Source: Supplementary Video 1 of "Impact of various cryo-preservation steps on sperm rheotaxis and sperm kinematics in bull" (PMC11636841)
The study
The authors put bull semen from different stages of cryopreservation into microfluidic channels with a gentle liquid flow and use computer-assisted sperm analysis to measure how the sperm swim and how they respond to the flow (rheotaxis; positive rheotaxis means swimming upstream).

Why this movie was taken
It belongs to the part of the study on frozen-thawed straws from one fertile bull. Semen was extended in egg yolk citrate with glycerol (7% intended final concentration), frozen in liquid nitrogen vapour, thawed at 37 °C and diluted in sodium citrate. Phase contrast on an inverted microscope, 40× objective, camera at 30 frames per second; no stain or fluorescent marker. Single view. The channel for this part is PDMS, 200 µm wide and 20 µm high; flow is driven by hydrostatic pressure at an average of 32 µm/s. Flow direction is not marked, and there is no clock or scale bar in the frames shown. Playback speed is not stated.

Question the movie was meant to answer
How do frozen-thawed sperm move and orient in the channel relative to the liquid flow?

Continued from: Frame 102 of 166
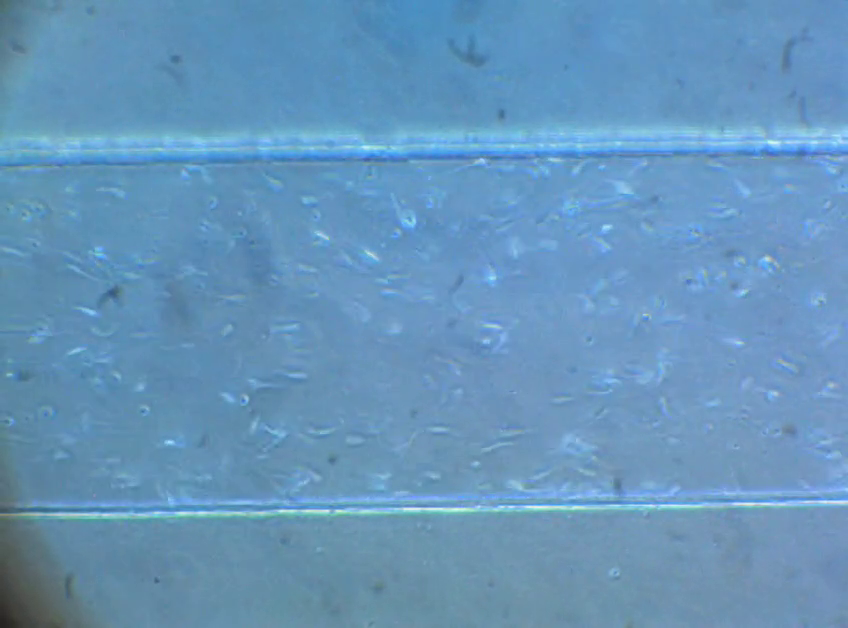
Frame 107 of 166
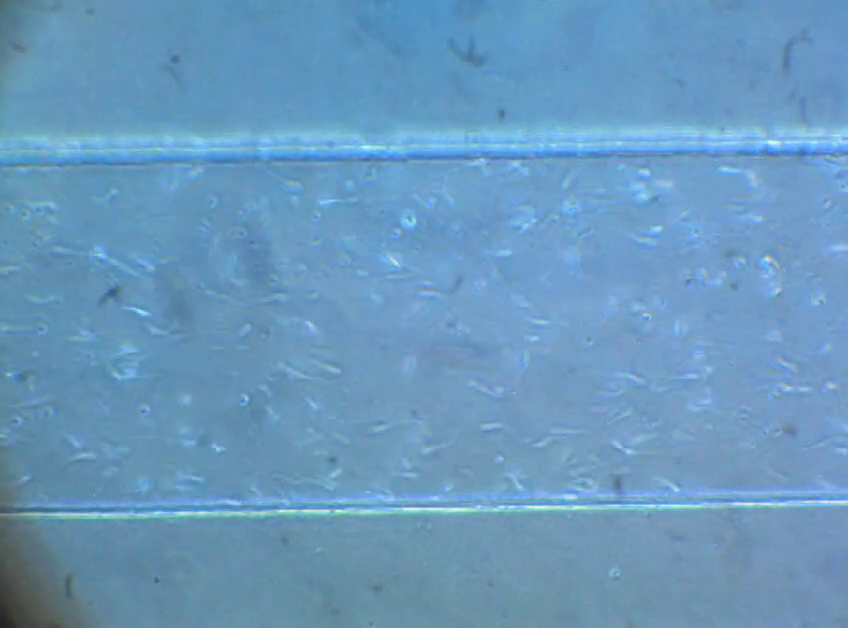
The current is probably carrying a group of sperm together. Three slender cells lying nearly along the axis, tens of micrometres from the side wall nearer them, each advance roughly 30–35 µm away from the shaded end, and their spacing hardly changes. One looks arched at first and straighter at the end, while another stays gently wavy. Independent swimmers would rarely match so closely, so shared fast fluid near mid-depth explains them best, though weak beating could be superimposed. At real-time playback this is about 200 µm/s, far above the 48 µm/s expected there, so either they also swim or playback or local flow differs from the stated values.

A brighter body toward the opposite wall covers nearly as much, about 29 µm. A mid-width cluster drifts about 25 µm and fades into short separate pieces, probably overlapping cells moving apart or leaving focus. Rounded objects hold their places, still attached. Close to one side wall, two sperm move the opposite way, gaining about 15–18 µm toward the shaded end, so upstream swimming continues where the fluid is slow.

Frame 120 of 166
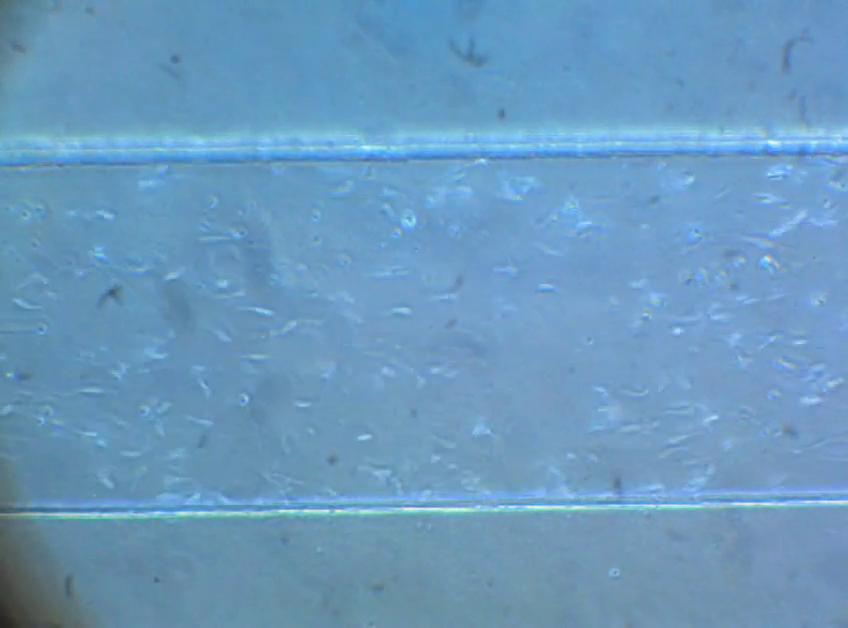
The flow seems to carry mid-channel sperm in parallel layers of different speed, with steering visible mainly near the walls. In the half farther from the shaded end, a compact, spindle-shaped sperm advances about 39 µm in seven frames without visible bending. A slender cell nearer the side wall keeps a similar or slightly faster pace for the first six frames. Between them, the hook-shaped sperm, now seen as an open U, holds its curve and drifts only about 15 µm over the whole interval. A beating tail would change that curve, so this cell is weak or immotile and probably in slow fluid near floor or ceiling.

A V-shaped outline travels roughly 40 µm while becoming slanted, then breaking into blurred patches. It could be one tumbling or bending sperm, or two overlapping cells separating.

Along the two side walls at least three sperm gain about 25–40 µm toward the shaded end. They share the channel with the drifting cells, so where a sperm lies and whether it beats probably decide its direction. The row of rounded objects remains attached, and a sparse patch at mid-width seems to shift downstream, which fits bulk transport.

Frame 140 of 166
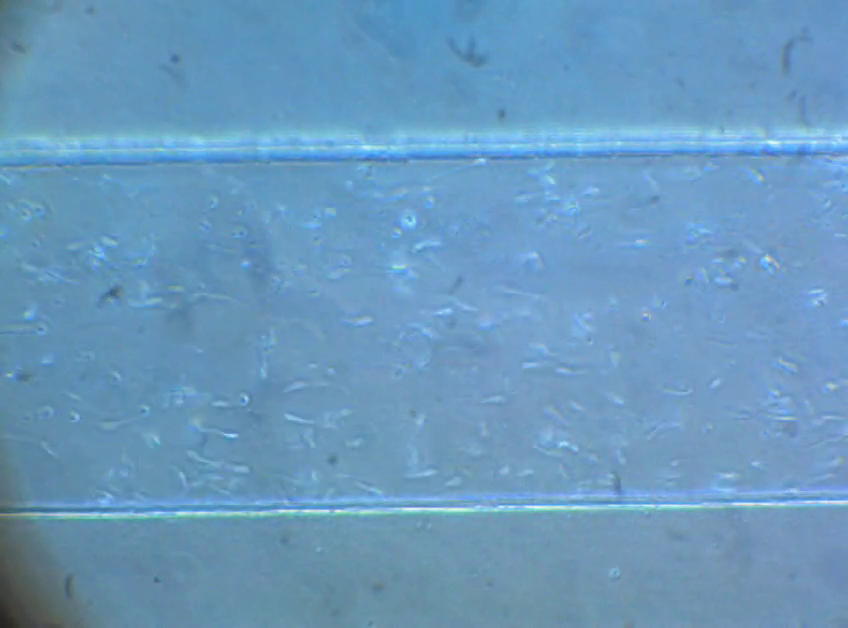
Slow fluid favours upstream travel only for sperm that can beat. At least four sperm along the two side walls advance about 30–70 µm toward the shaded end over these twenty frames. The U-shaped sperm is also slow, but the current carries it steadily downstream by about 23–26 µm, little more than 1 µm per frame, with its curve unchanged. A compact sperm nearer one side wall covers about 16 µm downstream in the first three frames alone, and two closely paired bodies later match that pace with their spacing kept.

If the fast cells are passive at mid-depth, this fourfold difference would place the U-shaped cell roughly 1–2 µm from floor or ceiling, whatever the playback speed. Shear is strongest there, but turning shear into upstream travel needs thrust, and its unchanging tail suggests it has little.

The mid-width region that was sparse now holds more sperm, with sparse fluid farther downstream, consistent with bulk transport. An oblique body and the rounded objects stay put, probably attached.

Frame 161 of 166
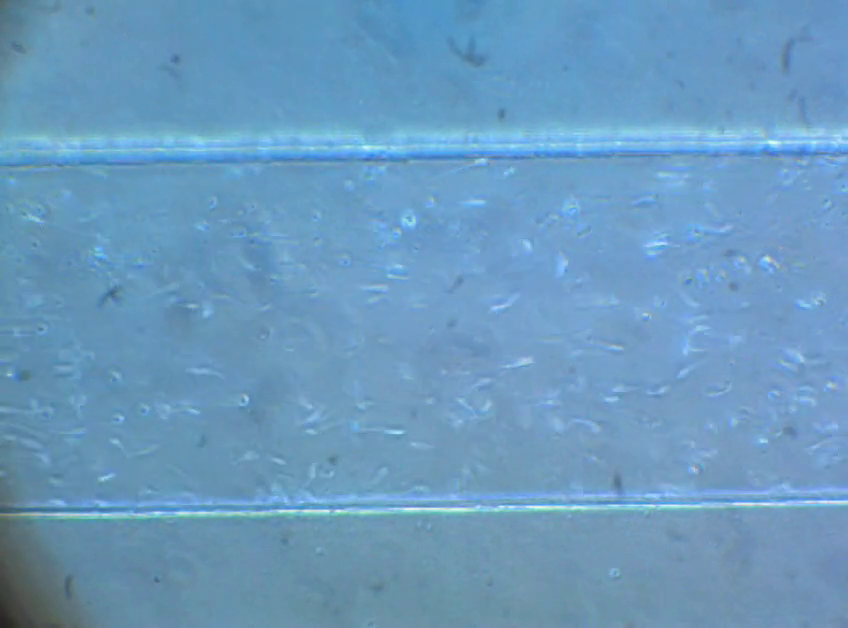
Flow still moves mid-channel sperm in layers, and its speed there seems to depend on depth more than on position across the channel. A bright winged body, probably two or more overlapping cells about 50 µm from one side wall, travels roughly 60 µm in ten frames with its parts staying together. A sperm closer to mid-width covers only about 40 µm in the same time. In a channel ten times wider than high, flow should be nearly even across this region, so the slower sperm probably lies nearer floor or ceiling.

That sperm's bright head leads downstream and its tail trails behind. The cell stays slightly oblique, and its tail straightens somewhat, so weak beating remains possible, but it does not turn upstream. The U-shaped sperm keeps its curve and drifts about 24 µm over the whole interval, its earlier pace. The rounded objects remain attached.

Only within a few micrometres of the side walls do I see steady progress the other way: two sperm at one wall gain about 60–80 µm toward the shaded end and two at the opposite wall about 30–40 µm.

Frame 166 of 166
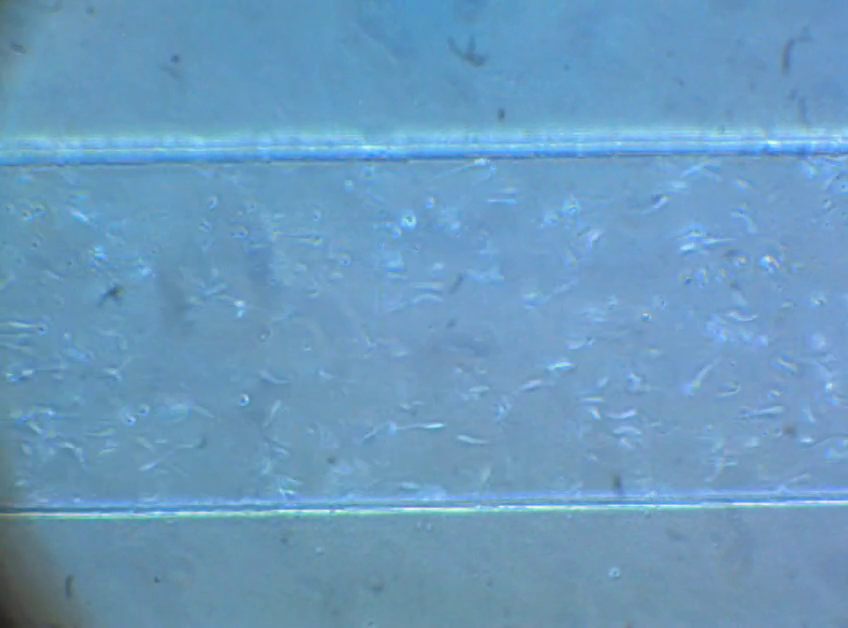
As the movie ends, flow still dominates mid-channel and moves sperm the same way at depth-dependent speeds. The winged body, the head-first sperm near mid-width and a longer, gently wavy sperm closer to the opposite side wall each advance about 23–27 µm. The U-shaped sperm keeps its curve and drifts only about 5 µm, as expected for a weak cell in slow fluid. At mid-width, an overlapping group travels about 20 µm and loosens into separate bodies, probably sperm at slightly different depths being sheared apart. The attached objects hold their places.

Close to both side walls, a few sperm still advance toward the shaded end, by up to about 15 µm. Cells without visible beating move the other way throughout, so the current most likely runs away from the shaded end and these wall sperm are swimming up it. Positive rheotaxis is therefore present in a minority near the walls, while transport and passive turning explain most motion in mid-channel. Without a fresh-sperm control or known playback rate, the movie cannot say how much freezing and thawing changed either.

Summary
Sperm push forward when dyneins bend the flagellum. In other work, shear near a surface swings the tail downstream and turns the head upstream (PMC4031982), but upstream progress needs enough thrust. This movie (frames 1–166, about 5.5 s if playback is real-time) shows two populations. In mid-channel nearly all cells travel away from the shaded end, probably downstream, at about 2–6 µm per frame. Many hold a fixed shape, heads leading or trailing, so flow carries them; one straight sperm goes tail-first (frames 73–89) and another head-first (73–89). Close to both side walls, some sperm swim the other way from about frame 8 to the end, the longest followed for roughly 190–320 µm at about 3.5 µm per frame. Regular swings every five to seven frames show beating or rolling in a few cells, at a wall (60–90) and in mid-channel (71–89). A hook- or U-shaped cell creeps downstream unchanged throughout. One wall is hidden at frame 59 only, and the upstream sperm there reappears by frame 60.

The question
The movie answers this partly. Frozen-thawed sperm behave differently by place: within a few micrometres of the side walls, upstream, stalled and downstream cells are about equally common, whereas beyond 40 µm more than nine in ten tracked cells move downstream. Positive rheotaxis is therefore present, but in a minority in slow fluid. The authors describe this movie as abnormal positive rheotaxis in a backward direction. Sperm that face upstream but are carried tail-first (frames 28–49 and 73–89) could be what they mean. Heads of most wall swimmers are too blurred to say which end leads. Flow direction is inferred from drifting specks and stiff cells. Playback speed is unknown, and many mid-channel speeds exceed the stated flow, so swimming speed and motile fraction cannot be measured. No unfrozen control appears, so freezing cannot be blamed.

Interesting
First, direction depends on position: sperm climb the walls while stiff cells drift past facing either way. Slow corner fluid probably lets weak thrust win, and in other work bull sperm in microchannels swim mostly along corners (PMC4876399). I am confident of the two directions, less of the cause. Killed sperm and tracer beads in the same channel, then a stop in flow, would separate drift from thrust, and a sharper view of the heads would test backward travel.

Second, one curved sperm keeps its hook or U from frame 8 to 166 while drifting about 1.2 µm per frame. This may be a fixed tail bend from cold or osmotic shock, or a defect that was there before freezing; a small spot inside the bend may be the head or a retained droplet. I am confident the curve persists, unsure of its cause. Tail shape before freezing, after thawing and after dilution at several osmolalities, with a viability stain, would test it.

Third, many small rounded objects hold the same places throughout, and a row of them sits in the same place in the paper's second video. They could be egg yolk particles, other cells or sperm heads stuck to the glass or PDMS; I am confident of attachment, not identity. A DNA stain, semen-free extender and coated channels would identify them and show whether surface sticking removes sperm from the flow.

